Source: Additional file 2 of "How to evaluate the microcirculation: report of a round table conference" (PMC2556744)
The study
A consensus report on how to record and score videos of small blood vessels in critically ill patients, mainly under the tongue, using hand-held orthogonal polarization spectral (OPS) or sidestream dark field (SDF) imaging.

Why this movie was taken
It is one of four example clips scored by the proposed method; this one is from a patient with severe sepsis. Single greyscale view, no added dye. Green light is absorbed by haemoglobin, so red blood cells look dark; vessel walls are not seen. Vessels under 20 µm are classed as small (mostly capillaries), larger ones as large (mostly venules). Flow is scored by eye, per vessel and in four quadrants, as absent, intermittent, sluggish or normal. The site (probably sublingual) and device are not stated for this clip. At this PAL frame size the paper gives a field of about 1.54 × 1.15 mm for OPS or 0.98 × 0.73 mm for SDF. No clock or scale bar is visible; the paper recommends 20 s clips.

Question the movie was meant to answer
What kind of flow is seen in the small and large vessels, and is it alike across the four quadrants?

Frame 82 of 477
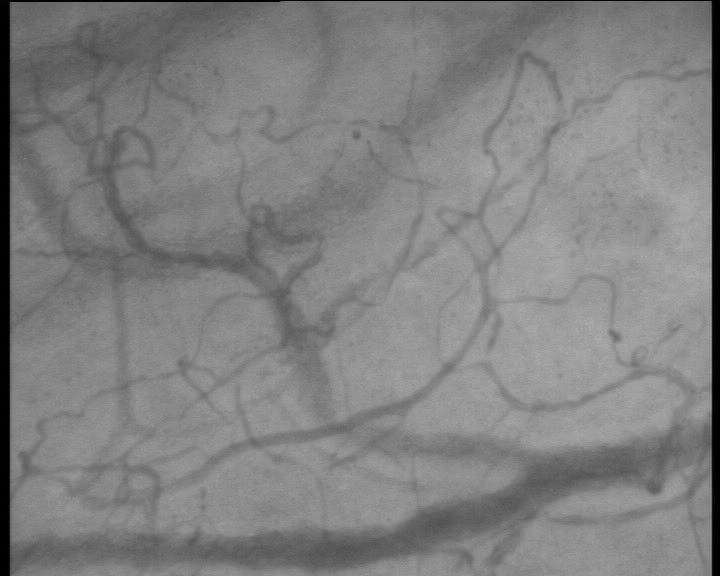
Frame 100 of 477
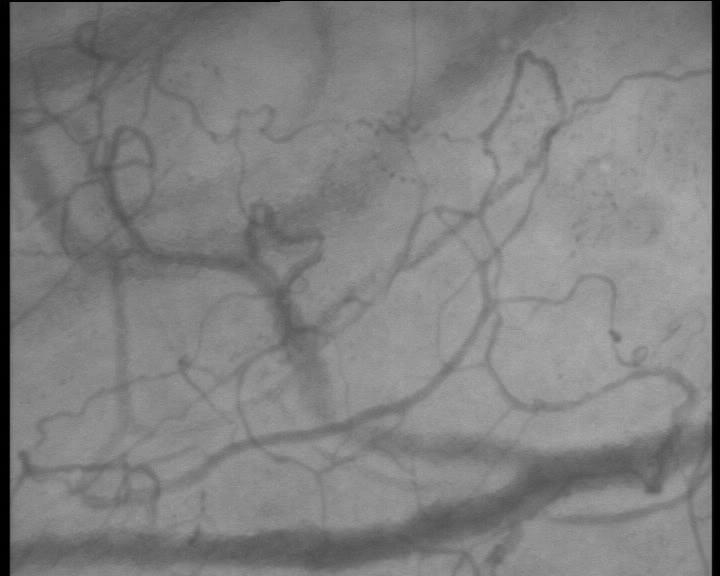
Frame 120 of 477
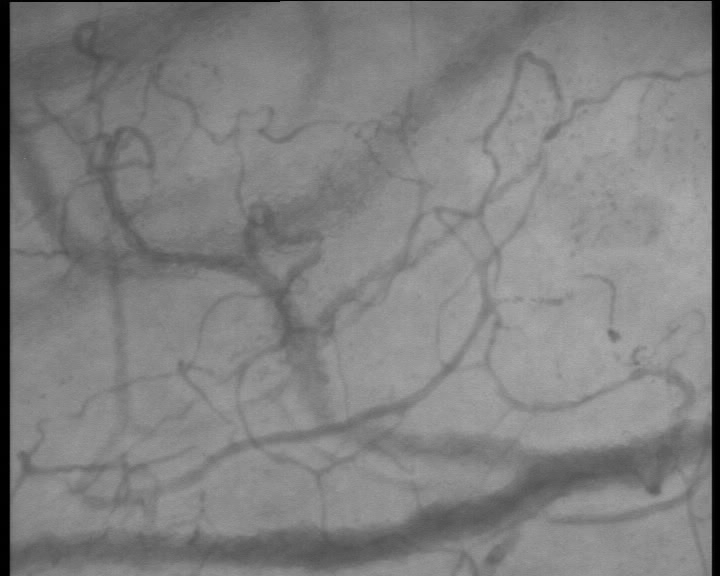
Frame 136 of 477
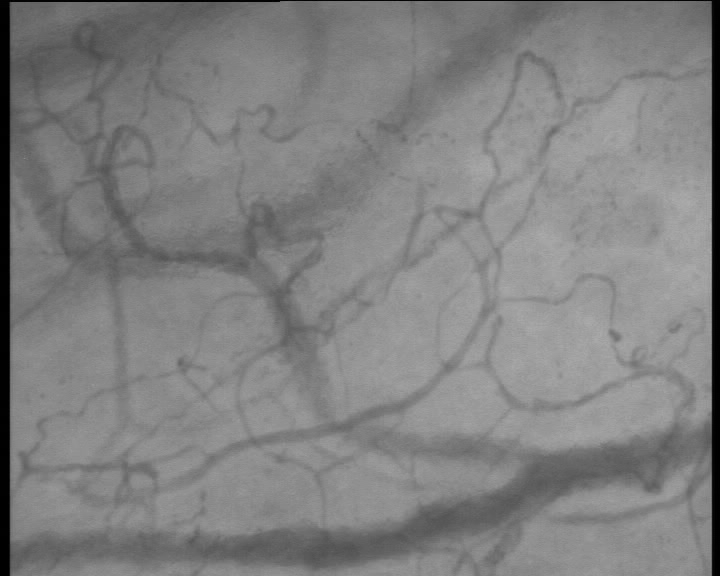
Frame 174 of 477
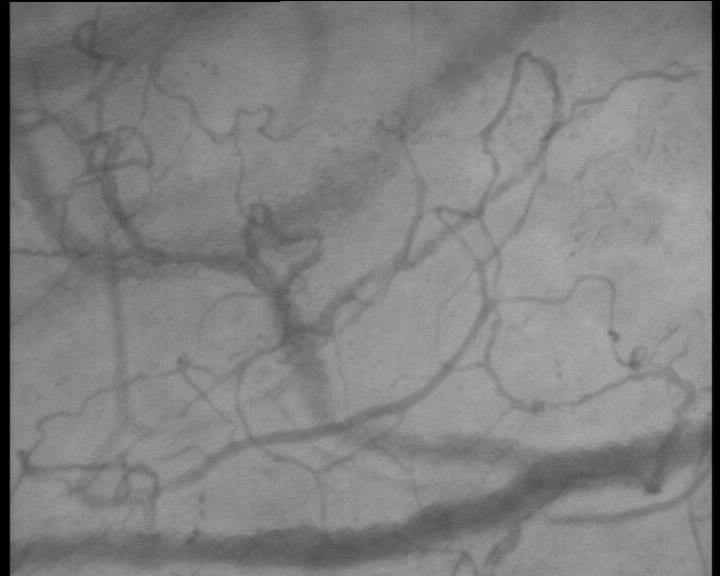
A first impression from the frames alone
A short wide path seems to join the supply vessel directly to the large venule, and leukocyte-like bodies roll along it. Seen: red cells run along the curved vessel to the junction, and part of the stream enters the tributary, which is wider than a capillary, keeps a nearly continuous column and drains to the large venule without an obvious capillary stretch. Slow bright bodies start rolling soon after the junction. Established: rolling is mainly a property of venular endothelium, and shunting past capillaries has been proposed in sepsis. Inference: this may be a preferential channel or arteriole-to-venule connection, with the wall changing to a venular type close to the junction. The alternative is that the curved vessel is itself a venule. The notes call this route a tributary but do not address the conflict between arterial-side supply and rolling on its wall.

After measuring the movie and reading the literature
Capillary-sized branch, not a clear shunt
A branch that seemed to carry blood straight from a small artery to a vein begins as narrow as a neighbouring capillary, and all slow white-cell-like bodies lasting half a second or more were seen only further along, once other small vessels had joined it.

Not testable here: oxygen saturation, wall type and depth. Not tested: whether such a route recurs in other clips. Everything below concerns one junction in one clip.

The first reader proposed that a wide tributary joins a curved supply vessel directly to a large venule, with leukocyte-like bodies rolling from soon after the junction. The route exists, but its width and the place of rolling were misread.

The curved vessel does supply the junction: about 75 px per frame towards it (CI 70-95), and flow leaves through all three outlets tested, B, C and E (E only just). It is best read as a terminal arteriole.

The tributary B begins narrow. Its red-cell column is 4.7-7.1 px over the first 85 px, like most of capillary C from the same junction, and cells pass in trains with gaps. One side vessel, H, clearly flows into it at about 135 px; inflow from F and G is not established.

Long-lasting slow bodies are found only downstream: 7 of 7 tracks at the stricter threshold and 21 of 21 at the looser one lie beyond 140 px, with none in the first 140 px and none along 392 px of the supply vessel. The detector recovered 60 of 60 injected bodies of amplitude 8 or more in both places, but only 26 and 38 of 60 at amplitude 6, so faint ones could be missed. Shorter slow events begin nearer. One body fell from 18-30 to about 4 px per frame at about 95 px. A second, entering at frame 333, probably did the same near 146 px. The other six of eight bright inlet events were not followed. So there is no conflict between arterial supply and rolling: none was detected on the arterial-side wall. Why bodies slow (wall, widening or confluence) is untested.

Capillary C leaves the same junction and reaches the same confluence over about the same length (236 against 230 px). It is faster than B's inlet (37 against 26 px per frame), but B is faster than C beyond about 60 px (54). By my arithmetic B's transit is similar or slightly shorter, about 5.5 against 6.2 frames. This leaves a functional shunt possible (about 12%) but unsupported. Overlap in depth also remains possible, since no body was followed across the junction and A-to-B coupling is marginal.

The source paper gives scores for this clip and a general remark on rolling in larger venules; none of its three figures shows it. Sublingual rolling in sepsis has been counted (PMC6164176), and adhesion at the capillary-to-venule transition is described (PMC6008471). This is a tidy case of known physiology.

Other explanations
1. Preferential channel or functional shunt, about 12%. For: one traceable route of about 334 px (0.45 mm if SDF), brisk flow, transit similar to or slightly quicker than C. Against: capillary-calibre inlet and a neighbouring capillary of equal length from the same junction. Not excluded without saturation data.
2. A is a venule, about 3%. For: calibre is not diagnostic. Against: divergent flow in 3 of 3 tested outlets, fast flow, 0 rolling tracks in A with 60/60 injected bodies detected at amplitude 8 or more.
3. Bright bodies are plasma gaps or image artefacts, about 2%. Against: tracks last up to 43 frames at threshold 3 while red cells move 26-54 px/frame; 0 tracks in A.
4. A and B merely overlap in depth, about 3%. For: A-to-B coupling is only marginal and no body was followed from A into B. Against: bright events enter B at the junction itself and run away from it (8 events).

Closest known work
Nearest: PMC6164176 (passages opened), rolling leukocytes counted in sublingual SDF clips (median 26 per field in septic shock, 9.8 in controls), primarily in post-capillary venules. Same: imaging, site type, slow bodies. Differs: does not map where rolling starts along one route.
PMC6008471 (passages opened): leukocyte adhesion is maximal near the capillary to post-capillary venule transition, at expansions. Same: place. Differs: mouse pial vessels and microfluidics.
PMC5438556 and PMC4208634: abstracts in search only; venule-restricted recruitment, and margination at arteriole shear.
Left as new: only the position of onset in one human vessel.

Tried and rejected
Haemoglobin saturation: impossible with one colour. Following a body from A into B: not achieved; coupling of A's end to B r=0.13 (null 0.12), C r=0.19 (0.13), E r=0.13 (0.12), lags uncorrected. Directions in F, G, J, D, D2 and the branch at (405,405) not relied on. My earlier claims that B is no faster than C, that F is a proven inlet, and that every neighbouring venule is bright were withdrawn or narrowed. Fate of 6 of 8 inlet events: not resolved.

